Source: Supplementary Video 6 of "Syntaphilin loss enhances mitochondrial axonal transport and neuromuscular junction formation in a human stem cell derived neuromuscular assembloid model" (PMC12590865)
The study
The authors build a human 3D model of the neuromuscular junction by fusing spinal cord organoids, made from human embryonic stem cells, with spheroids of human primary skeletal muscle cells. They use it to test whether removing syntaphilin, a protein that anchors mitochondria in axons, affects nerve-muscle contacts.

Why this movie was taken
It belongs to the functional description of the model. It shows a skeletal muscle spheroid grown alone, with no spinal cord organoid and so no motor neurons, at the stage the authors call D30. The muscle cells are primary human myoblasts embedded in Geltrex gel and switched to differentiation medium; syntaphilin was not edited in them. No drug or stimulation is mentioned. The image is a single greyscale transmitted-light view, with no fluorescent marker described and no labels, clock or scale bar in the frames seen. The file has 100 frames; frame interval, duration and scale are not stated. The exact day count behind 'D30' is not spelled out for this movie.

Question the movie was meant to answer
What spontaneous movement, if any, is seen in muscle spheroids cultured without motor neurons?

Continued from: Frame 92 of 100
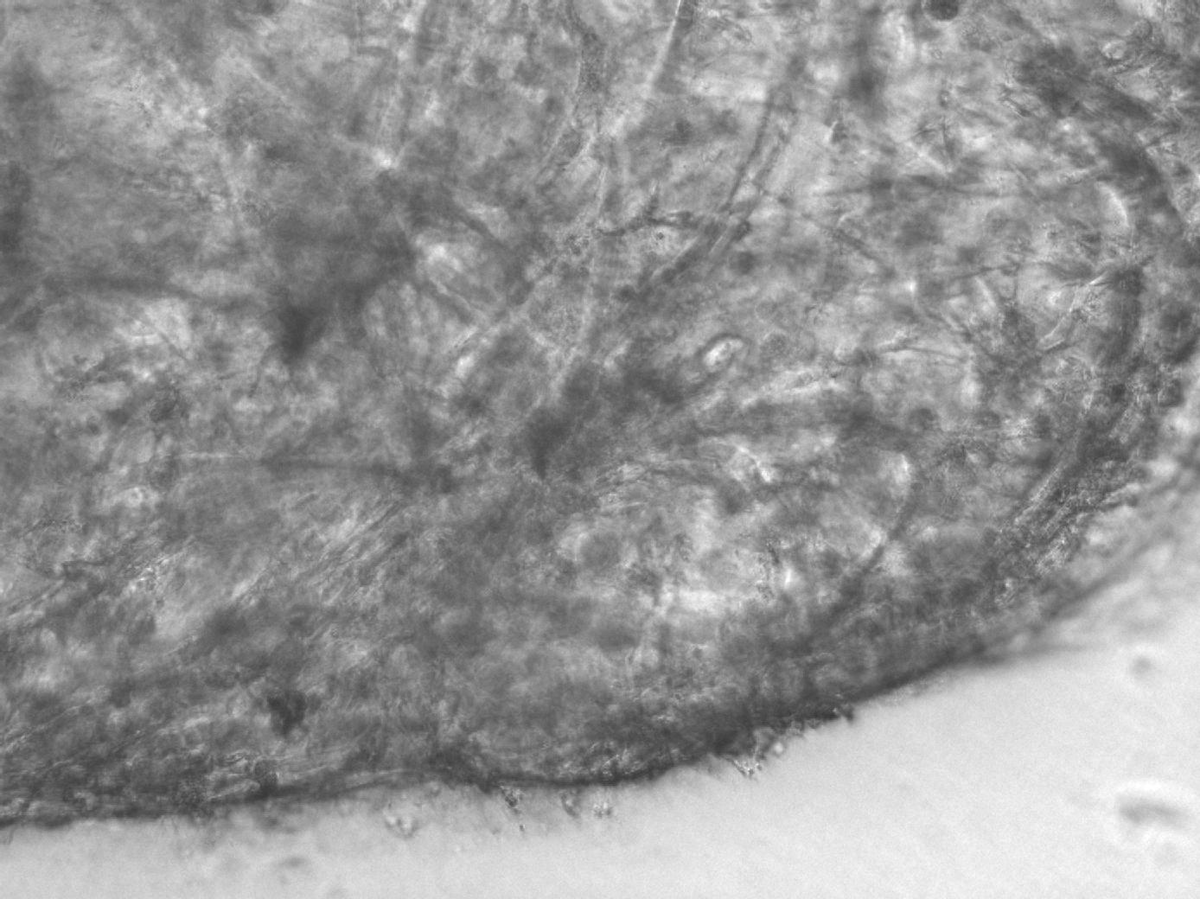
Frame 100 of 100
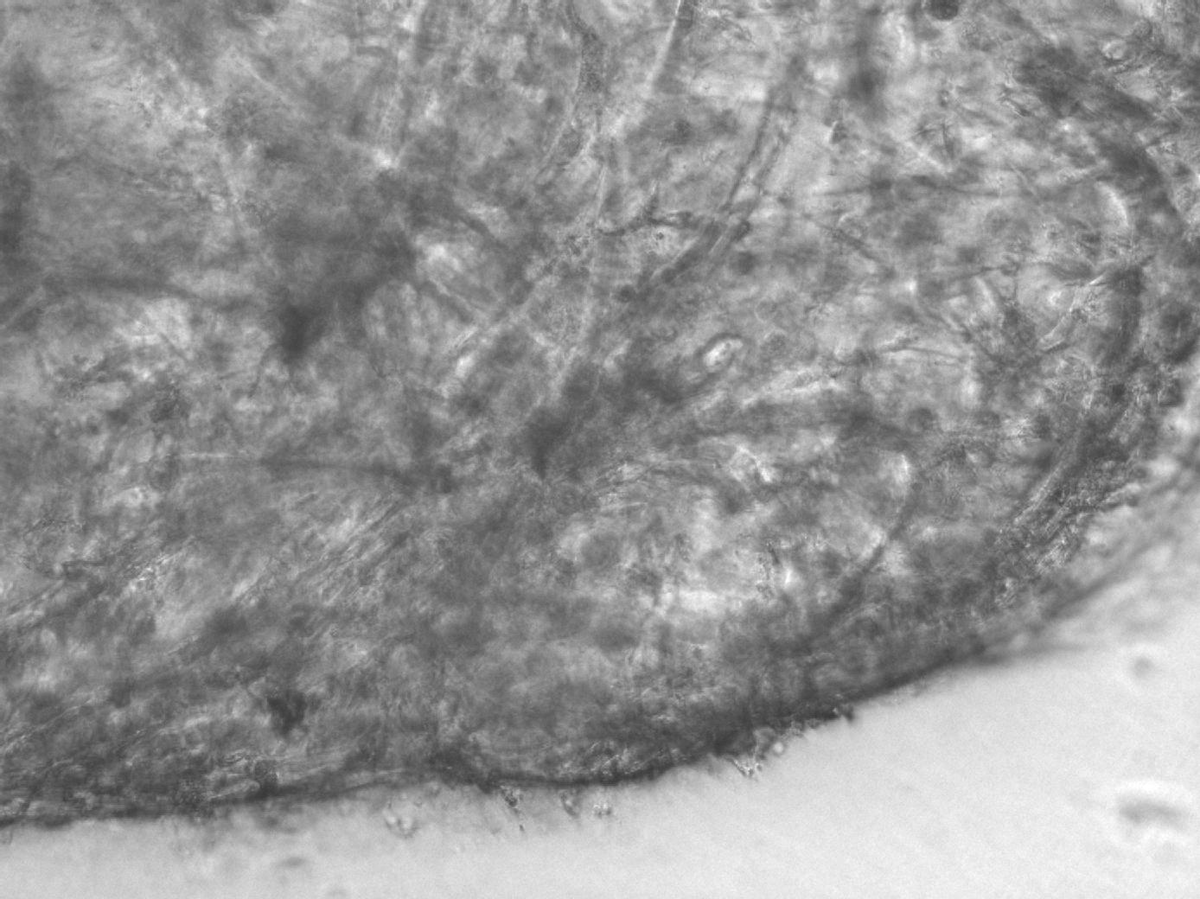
The muscle ends the recording almost as it began, with no further twitch. Its slow drawing-in has added up: the lower rim and the debris on it have moved inward by roughly a thousandth of the field's width since the first frame, the deeper interior by only about a quarter as much, and specks in the medium hardly at all. The tissue has thus compacted slightly, through cell tension, or has settled or tilted; the movie cannot tell these apart.

This part of one spheroid therefore shows no contraction obvious to the eye without motor neurons, only two faint local jerks. The simplest reading is that a few myotubes can fire and shorten on their own, while most rarely or never reach threshold, or fire without enough sarcomere shortening to move the tissue. The observation fits a need for nerve input to produce frequent, coordinated contraction, but does not prove it. Adding acetylcholine or a direct electrical pulse would test whether the contractile machinery is ready and only the trigger is missing. More spheroids, filmed at a known frame rate for longer, would show how common such twitches are.

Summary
Differentiation medium drives human myoblasts to leave the cell cycle and fuse into myotubes, while Geltrex anchors them. The long strands crossing this spheroid and curving along its dense rim are probably myotubes or their bundles, although the unlabelled view cannot confirm fusion or sarcomeres. In the body, motor axons release acetylcholine, the fibre depolarises, the sarcoplasmic reticulum releases calcium and sarcomeres shorten. With no motor neurons here, contraction would have to begin within the muscle.

The tissue stayed nearly at rest from frame 1 to frame 100; real time is unknown because the frame interval is not given. One small interior patch, beside a dark cell mass, jerked and recoiled at frames 7 to 8 and again, more weakly, at frame 19. This is most simply a local, self-generated twitch of one or a few myotubes. No neighbouring strand joined in, and no clear twitch followed. The spheroid also drew in slowly and smoothly: its lower rim moved inward by about a thousandth of the field's width over the recording, the deep interior about a quarter as much, and specks in the medium hardly at all. Most myotubes may seldom reach threshold, be too immature to shorten, or twitch too weakly to move the matrix. Loss of viability in parts of the tissue is not excluded.

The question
Without motor neurons, this spheroid shows no contraction obvious to the eye. Close measurement finds two faint, brief jerks at a single site (frames 7 to 8 and 19) and a slow inward creep of the margin. In the paper's movie of contracting muscle fused with spinal cord tissue (Supplementary Video 1), neighbouring parts of the tissue shift against one another far more strongly and across the whole view, although the two movies may differ in scale and frame rate. The movie answers the question partly. For this region of one spheroid it argues against frequent, strong or coordinated contraction, but not against rare local twitching; twitches between frames or deep in the tissue could be missed. It fits a need for nerve input to make contraction frequent and coordinated, without proving it. Direct stimulation and more spheroids would be needed.

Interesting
1. The same small patch jerks twice, pulling tissue beside it from different directions, and recovers within one or two frames. It is probably a spontaneously firing myotube. Confidence that the patch moves is high; that it is muscle contraction is moderate. Faster filming with a calcium reporter, and tests with a sodium-channel blocker and with curare, would show whether it is an action potential and whether it is independent of acetylcholine receptors.

2. The margin creeps inward faster than the interior. Cell tension compacting the matrix, or settling and tilting of the spheroid, could explain this. The movement is clear, its cause a guess. Myosin inhibition while filming in depth would test it.

3. Strands near the margin run along the edge, whereas interior strands cross in several directions. Tension at a free boundary may align the cells. The pattern is fairly clear, its cause a guess. Staining for myosin heavy chain and actin, with laser cuts to the rim or a myosin inhibitor, would test it.

4. Dark, dense patches lie inside the tissue. They could be packed myotubes, dead cells starved of oxygen, or simply thicker tissue. Confidence in any one is low. Sections stained for cleaved caspase-3, a hypoxia marker and myosin heavy chain would separate these, and would show whether poor viability contributes to the stillness.

5. Small granular clumps and fine projections fringe the outer surface. They could be shed dead cells, or living cells extending into the surroundings; the clumps look more like debris. Confidence is low to moderate. Live/dead dyes with desmin and fibroblast markers, followed over days, would tell.

